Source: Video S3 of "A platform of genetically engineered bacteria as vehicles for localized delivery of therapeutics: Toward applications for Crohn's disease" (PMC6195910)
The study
The authors engineer E. coli to respond to nitric oxide (NO), a marker of gut inflammation, by switching on a motility gene (cheZ) and a therapeutic protein, and they measure swimming in microscope videos. Hmp is the bacterial protein that removes NO by converting it to nitrate.

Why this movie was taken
The text says the supplementary videos show cells lacking hmp. The caption gives only the video number, so the exact strain (hmp deleted alone, or together with cheZ, with or without a cheZ plasmid) and whether this sample received the NO donor (DPTA/NONOate, usually 50 µM) are unsure. Single panel, grey scale: bright cells on a dark background, probably eGFP made from plasmid pT5G, which was added for imaging. For motility videos, cells were gently spun down and resuspended in chemotaxis buffer. 41 frames; frame interval not stated. Scale bar 50 µm.

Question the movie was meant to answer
Do bacteria lacking hmp move in this sample, and if so, how many and in what way (swimming, tumbling or neither)?

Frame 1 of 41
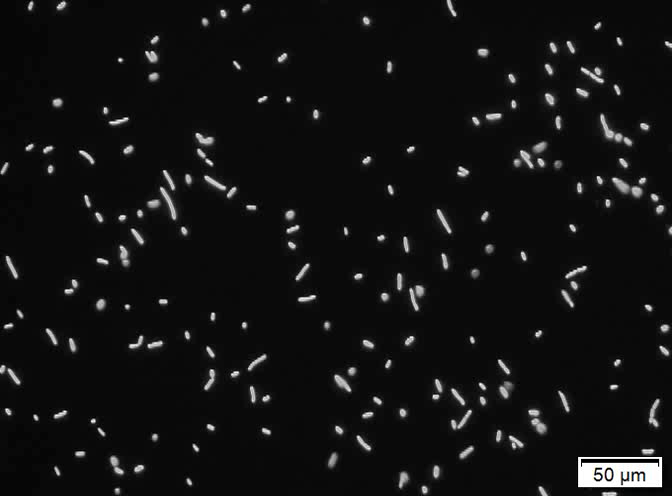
These are E. coli cells lacking hmp, probably lit by eGFP from the pT5G plasmid, resuspended in chemotaxis buffer, where they can swim but have little to grow on. From other work, E. coli swims by rotating a bundle of flagella: counterclockwise rotation gives a smooth run, and phosphorylated CheY switches motors clockwise, causing a tumble. CheZ dephosphorylates CheY, so cells without it tumble almost constantly and make little headway; in this design, NO switches on cheZ to restore runs. Hmp normally converts NO to nitrate, so its loss should let NO, if present, persist and signal longer, but also stress the cells more. Whether this strain carries cheZ, or received NO, is unknown.

The population is scattered mostly as single rods, with some touching pairs and small clusters. Most are short, but several reach about 15–20 µm, suggesting that some cells have elongated without separating, possibly from delayed division, or lie end to end as unseparated chains. Blurred, rounder cells probably sit off the focal plane or are tilted end-on, so some are likely suspended rather than settled on the glass. Fluorescence shows the cell bodies but not their flagella, and a single frame cannot tell swimming, tumbling or stationary cells apart.

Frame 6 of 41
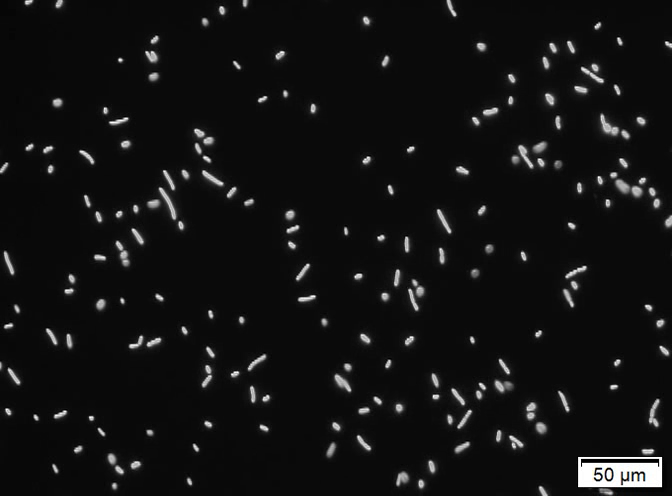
The bacteria split into two behaviours, and neither looks like swimming. Many cells, short and long, have moved together by roughly 3–4 µm in nearly the same direction, toward the upper left, whichever way their rods point. Independent swimmers would scatter along their own axes, so the fluid is probably carrying these suspended cells. Their neighbours, including several long filaments and chains, stay put, presumably stuck to the glass. The drift opens some apparent clusters: a rod slides off a small stationary group and another emerges beside a blurred, fixed cell, so these were overlaps rather than firm adhesion.

A few drifting rods change angle slightly, which Brownian rotation or shear could explain; weak tumbling is not excluded, since cells without CheZ can tumble with little net travel. NO-driven runs are not evident, although the unknown frame interval prevents speed estimates. Several blurred, round cells I took as likely suspended are stationary, so they are probably attached at one pole and standing end-on.

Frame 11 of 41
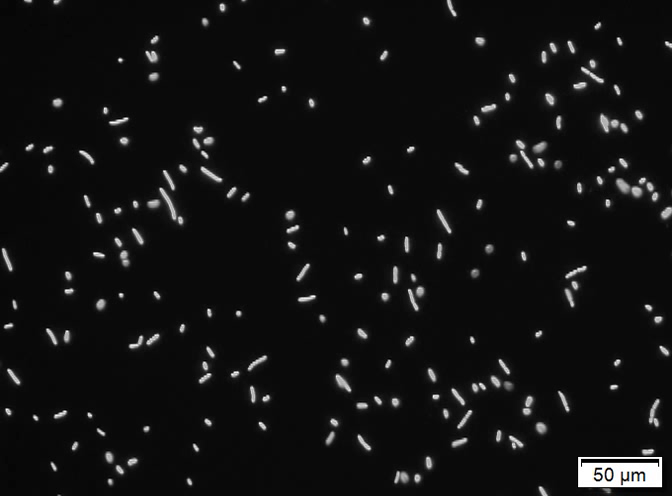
The population is still being carried rather than swimming. The same loose cells have moved about another 2–4 µm, again up and slightly left, and they lengthen or shorten their steps together. A self-propelled cell would vary its speed on its own or follow its own axis, but long rods at the left and upper left keep pace with short neighbours regardless of orientation, as expected of bodies in a slow current. The long filaments and chains among the central and lower cells hold position, so adhesion probably separates the two groups better than length does.

Some drifting cells also reorient: one near the top turns from oblique to nearly horizontal, and one at the upper right turns through about 25° toward horizontal. Brownian rotation or shear can explain this. Flagella-driven tumbling remains possible, but no repeated, abrupt turning marks it. One rod moves clear of a fixed, blurred cell, and right of centre a compact outline lengthens as a loose cell slides along a fixed one, both signs of overlap rather than binding or growth. No cell makes an obvious run, whether or not NO is present.

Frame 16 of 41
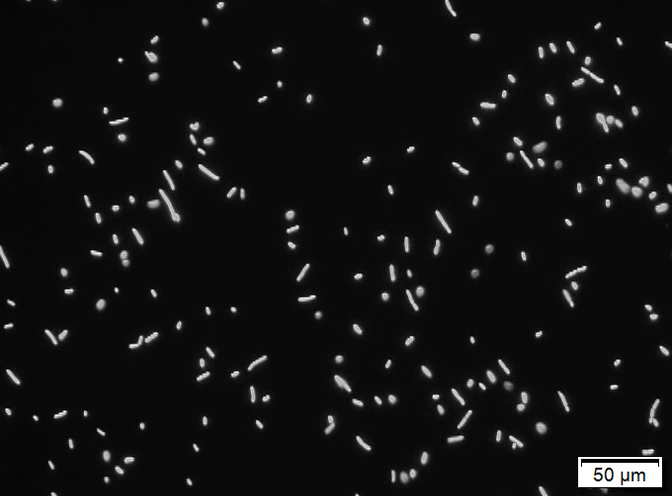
Passive drift still accounts for the movement: loose cells travel about 2–5 µm farther up and to the left, while attached neighbours stay put, so there is still no sign of cheZ-restored runs. The current pulls neighbours apart. Just right of the lower centre, one short cell leaves its fixed partner, and at the upper right a rounded cell slides off a stationary rod, exposing two bodies where one broad cell seemed to be. Elsewhere it brings bodies together, as when a short cell reaches the tip of a long, fixed filament at the left. These shapes come from overlap, not growth or division.

The drift is less uniform than I implied. One long upper-left rod moves only about 2 µm, probably because fluid moves more slowly near the glass. A few loose rods also rotate as they travel, including a short one near that rod, turning from oblique to nearly upright. This fits Brownian rotation or shear; weak tumbling cannot be excluded, but travel still follows the shared direction rather than each cell's own axis.

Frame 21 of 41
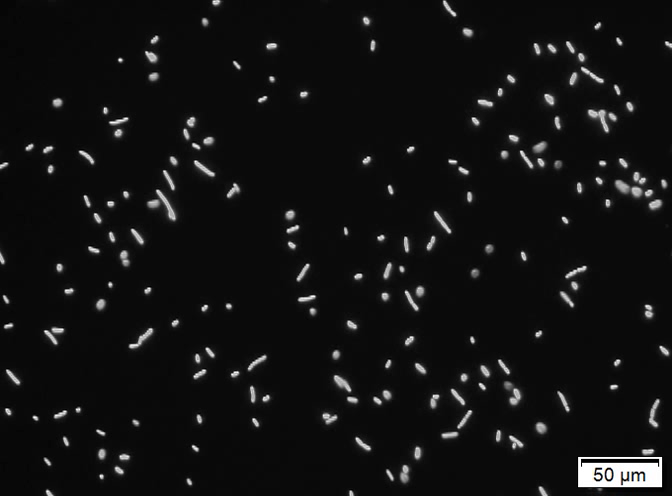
Drift still carries the loose cells. They travel about 3–5 µm, up and left with a little more leftward motion than before, whatever their orientation, so flagellar propulsion again need not be invoked. Several also rotate on the way: one rod near the centre turns steadily by roughly 25°, a left-hand rod swings from oblique to nearly horizontal, and an upper-right rod turns the opposite way toward upright. These differing directions argue against a single in-plane shear, so Brownian rotation probably contributes; the gradual turn at the centre does not look like repeated tumbling.

The current keeps rearranging contacts. Right of centre, a short cell pulls away from a fixed partner that made the two look like one jointed rod, while a loose rod at the left comes to touch a stationary one. Neither change is division or growth. The long left-hand filament swings its upper end about 2 µm to the left while its lower end stays put, and about ten other held rods pivot slightly the same way, so some attached cells are probably held near one pole and yield to the current.

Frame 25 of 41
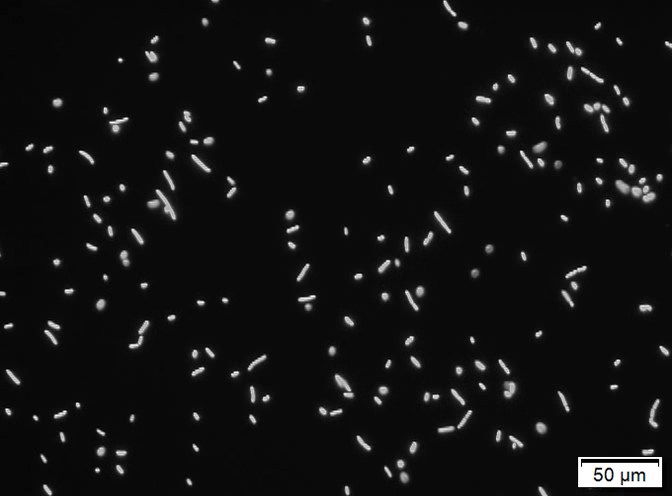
The current keeps carrying loose bacteria about 3–5 µm up and left, with no cell breaking into a run of its own, so the frames still give no evidence of cheZ-restored swimming. A long, loose rod at the upper left now keeps pace with short cells, showing that elongation alone does not hold a cell back. The centre rod that was already rotating swings smoothly toward oblique, without abrupt reversals. Shear or Brownian rotation explains this more simply than repeated tumbling.

Several composite shapes come apart. At the lower left, what looked like one long chain resolves into a loose rod sliding off a fixed, bent body. Elsewhere, a loose cell slides off a fixed rod at the upper right. Some apparent filaments were therefore overlapping cells, not division defects. The long left-hand filament holds its place while the short cell slides along its flank, so it remains attached and does not grip its neighbour.

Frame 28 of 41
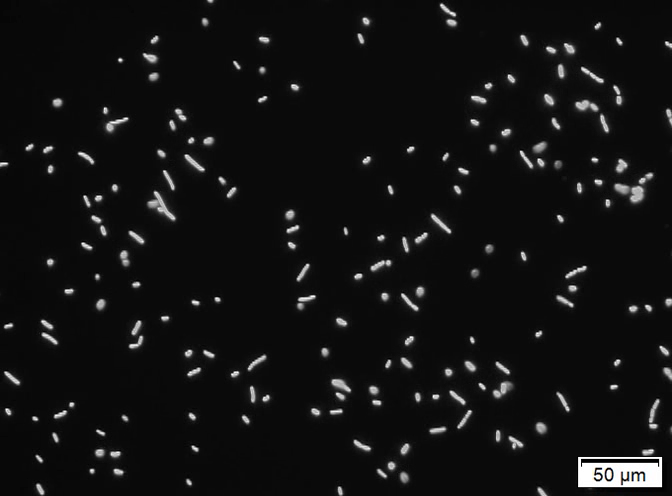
The current carrying these bacteria has turned, and cells held by one end turn with it. Loose cells drift about 4–6 µm almost straight left, having lost their upward component. Around twenty rods across the field keep their lower-right pole nearly in place while the opposite end swings about 1.5–4 µm left and down, turning the rod by up to about 25°, as tethered bodies would when trailing downstream. The long left-hand filament does this too, more slightly: several such rods are probably anchored at one pole, not along their whole length.

This shared swing points to an outside force. From other work, an E. coli cell tethered by a working flagellum spins around its anchor and reverses when the motor switches; these rods make one partial turn in a common direction, though the sampling could miss fast spinning. A compact pair at the far right, itself formed by drift a few frames ago, also separates as one cell moves off, confirming overlap rather than division. No loose cell makes a run against the current.

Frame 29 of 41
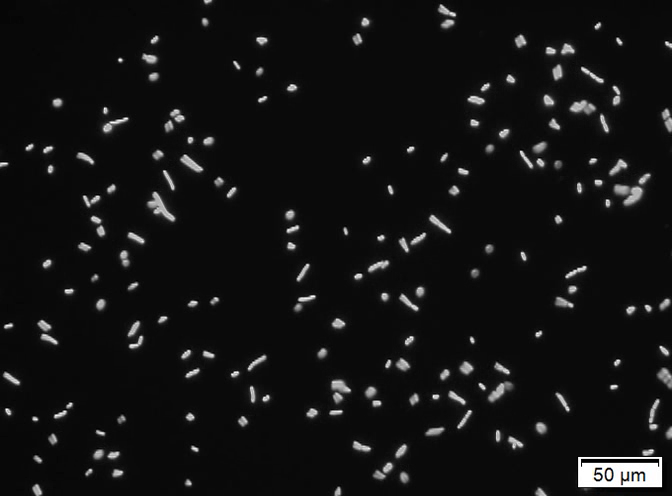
A shared push begins to act on the loose bacteria, left and slightly down. Their centres shift only about 1–2 µm, but their leading edges reach 2–3.5 µm ahead while their trailing edges advance about 1 µm, so the cells smear along one heading as the current accelerates. Sudden cheZ-driven runs would not share that heading. Many cells look doubled side by side, but this is probably one moving cell caught at two positions by exposure or frame blending. E. coli divides end to end, and not across a whole population at once.

The blur also shows how each cell is held. Loose short rods broaden along their whole length. Several long rods, and some short ones at the upper right, fan into wedges with a narrow lower-right pole, supporting one-pole anchoring. Other rods, some chains and the rounded, blurred cells near the centre stay put, probably held more firmly or sheltered near the glass. The common swing still does not suggest motor-driven spinning or tumbling.

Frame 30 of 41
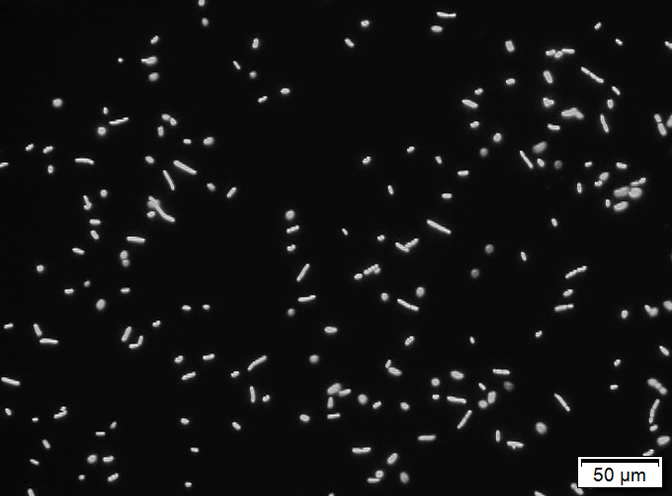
The push peaks now, left and clearly downward, and every cell that moves behaves like a passive body. Loose cells shift about 4–6 µm along that shared heading in this one step, the largest of the movie so far, and they are single again, so the side-by-side doubling was motion or blending, not division.

One-pole-anchored rods now act like weathervanes. Across the field, rods that were oblique have swung their free left ends down until many lie nearly along the flow, with their lower-right poles barely moved; since the frame before the push, many have turned by about 15–45°. Drag would turn them this way, because a rod lying across a flow meets more resistance than one lying along it (PMC6274349); working flagellar motors would not give so many cells the same partial turn. The long left-hand filament curves instead, probably because it flexes or hinges between unseparated cells. Several equally long rods and chains do not turn, so they are probably held at more than one point.

A drifting cell at lower centre comes against a stationary short rod, while an overlapping pair farther right separates. Neither tumbling nor cheZ-restored runs are evident.

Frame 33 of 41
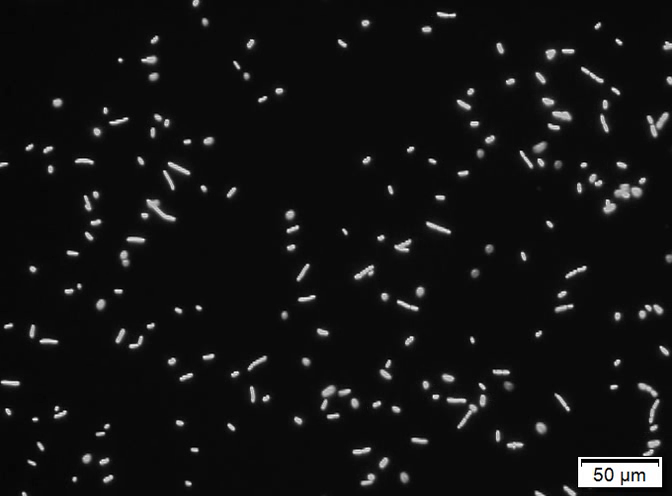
The strong push has eased, but the loose bacteria are still being carried left and slightly down, about 4–6 µm over three frames and slowest at the last step. Several rods travel broadside, including an upright one at the lower left. Flagellar propulsion drives a cell along its long axis, so this favours drift over cheZ-restored runs; tumbling is not evident either.

The anchored rods turn little further, probably because many already lie along the flow. One at the lower left completes its swing to horizontal, while several oblique filaments resist the current, consistent with adhesion at more than one point.

Drift also builds false chains: near the centre, a jointed rod slides alongside a short cell until they look like one filament. By contrast, an end-to-end pair at the far right travels intact, keeping its constriction and alignment, so it is probably two daughters not yet separated. That supports incomplete separation as the source of at least some longer bodies.

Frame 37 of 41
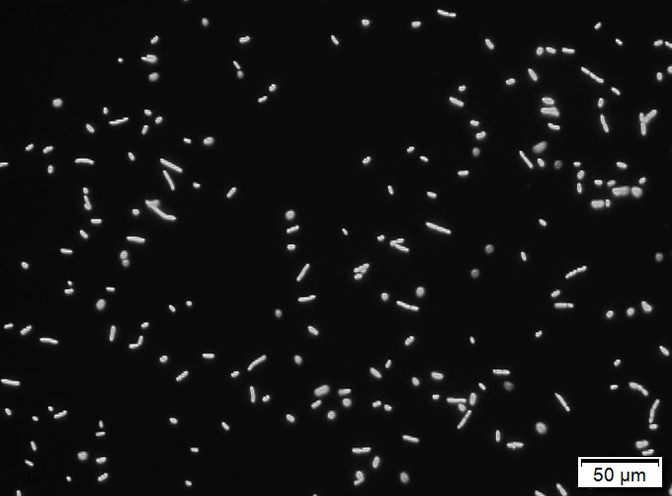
The current carrying the loose bacteria has turned again, now left and slightly up instead of left and slightly down. Loose cells travel about 3–7 µm over four frames, sharing this heading whichever way they point. The anchored rods answer it: many that had swung down nearly to horizontal stay close to that angle, but several tip their free left ends back up by roughly 5–15°, while firmly held rods and chains do not move. A reversal of the shared swing when the current changes again favours drag over flagellar motors.

Neighbouring loose cells rotate differently: at the lower left, an upright rod tips to oblique while an oblique one nearby becomes upright. Brownian rotation probably contributes; tumbling by cells without CheZ cannot be excluded, but no run reveals cheZ-restored swimming.

Drift also undoes earlier contacts. Right of centre, a broad body slides off a fixed short cell and levels out, and the false chain near the centre appears to come apart. At the far right, the end-to-end pair stays joined while a third rod closes onto its junction, a contact made by drift rather than branching growth.

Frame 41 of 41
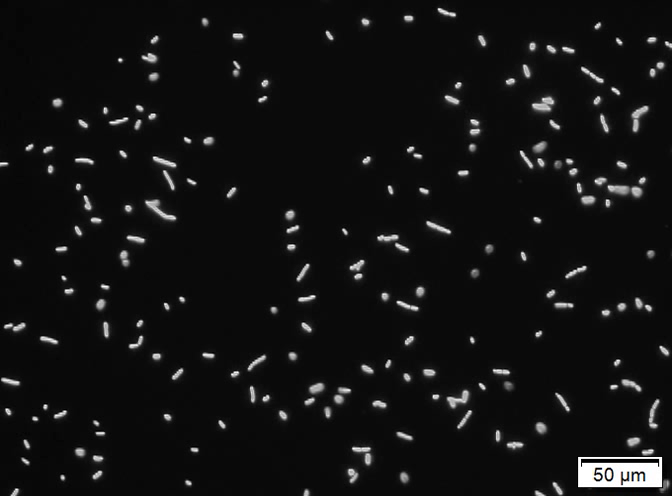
The movie ends with the loose bacteria still carried left and slightly up, about 3–6 µm whichever way they point. Several anchored rods, including two at the lower left, keep tipping their free left ends upward by about 5°, one by more than 20°, still trailing the current; the firmly held chains do not move, and no cell makes a run of its own.

Drift is still making and breaking contacts. A loose rod at the left edge closes on a fixed neighbour, while a loose cell at the right slides off a stationary one. At the far right, the third rod slides over the upper half of the end-to-end pair, so the apparent branch becomes a bend. This supports overlap, but hides whether the pair is still joined.

No frame shown gives convincing swimming or tumbling. Losing hmp should not itself remove motility, and losing cheZ alone would be expected to leave cells jittering and tumbling. These loose cells follow the current too closely for that, so their flagella are probably absent, damaged or not turning, perhaps from growth state, NO stress or handling. Missing cheZ activity could coexist with this but would not explain it, and weak tumbling could still be hidden.

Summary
These E. coli lack Hmp, so any NO should persist longer. In the authors' design, NO switches on cheZ, and CheZ keeps CheY dephosphorylated so that flagella can sustain runs. No run appears here, and a shared current explains almost all net movement. From frames 1 to 25, loose cells drift up and left whatever their orientation, while attached neighbours stay put; a few held rods already pivot slightly by frame 21. By frame 28 the current has turned left. It surges left and down between frames 29 and 30, carrying loose cells about 4–6 µm in one step against roughly 0.6–1.3 µm in most steps before frame 26. Frame spacing is uneven by about twofold, too little to explain that surge. Many rods swing about one anchored pole until they lie nearly along the flow. The push eases by frame 33, and by frame 37 the heading is slightly upward, lasting to frame 41. Reoriented rods keep most of their new angle, but several tip back upward, in most cases by about 5–20°, as the current does. Loose cells also rotate gradually, probably through Brownian motion and shear. Drift makes and breaks apparent clusters and chains; I saw no growth or division. Real times are unknown because the frame interval is not given.

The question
The cells move, but I found no swimmer among roughly 180 bodies. About 40% are carried by the current in any interval and the rest are attached, some pivoting on one pole. The loose cells share one heading almost perfectly and change it together, which independent swimmers would not do. Another video of this study (S2) shows what swimming looks like at the same magnification: cells travel along their own axes in all directions. Tumbling is not seen either: motion across the current is typically only about 0.15 µm per frame, and turns above 30° make up about 0.5% of steps, against 7–12% in the two videos with independent movement (S2 and S4), although those cells are shorter and turn more easily. The movie therefore answers clearly against sustained swimming and makes vigorous tumbling unlikely, while weak tumbling stays possible. CheZ sets the balance of runs and tumbles (PMC5947916), so its absence alone should leave moving flagella and visible jitter; absent, damaged or stopped flagella fit better. The movie cannot say why, because strain and treatment are unknown.

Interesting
Several bodies reach 15–20 µm, and some look beaded (frames 1–41). These cells also look longer than those in the study's other three videos (median outline about 6.6 µm against 4.3–5.5 µm, blur included). Some apparent chains were overlaps, but persistent ones could reflect blocked division or incomplete separation, perhaps from NO stress or the plasmid burden. I am confident of the length, unsure of the cause. Membrane and DNA stains, with and without NO donor and pT5G, would distinguish these.

Many rods pivot about one pole (frames 25–30) and partly swing back when the current turns upward (frames 33–41), so adhesion there is probably localised, perhaps through an old pole, fimbriae or a flagellum. I am fairly sure of the pivoting, but it lacks motor-like spinning. In other work, flow aligns attached E. coli filaments because drag is greater across a rod than along it (PMC6274349). Controlled flow, fast imaging and mutants lacking fimbriae or flagella could identify the tether.

Loose cells often touch fixed cells and then slide away (frames 16–41), suggesting weak cell–cell adhesion, although cells at different depths may only overlap. I am moderately sure that contacts rarely last. Three-dimensional tracking could confirm contact, and comparison with cells overexpressing Antigen 43, an aggregation adhesin, would test stickiness.

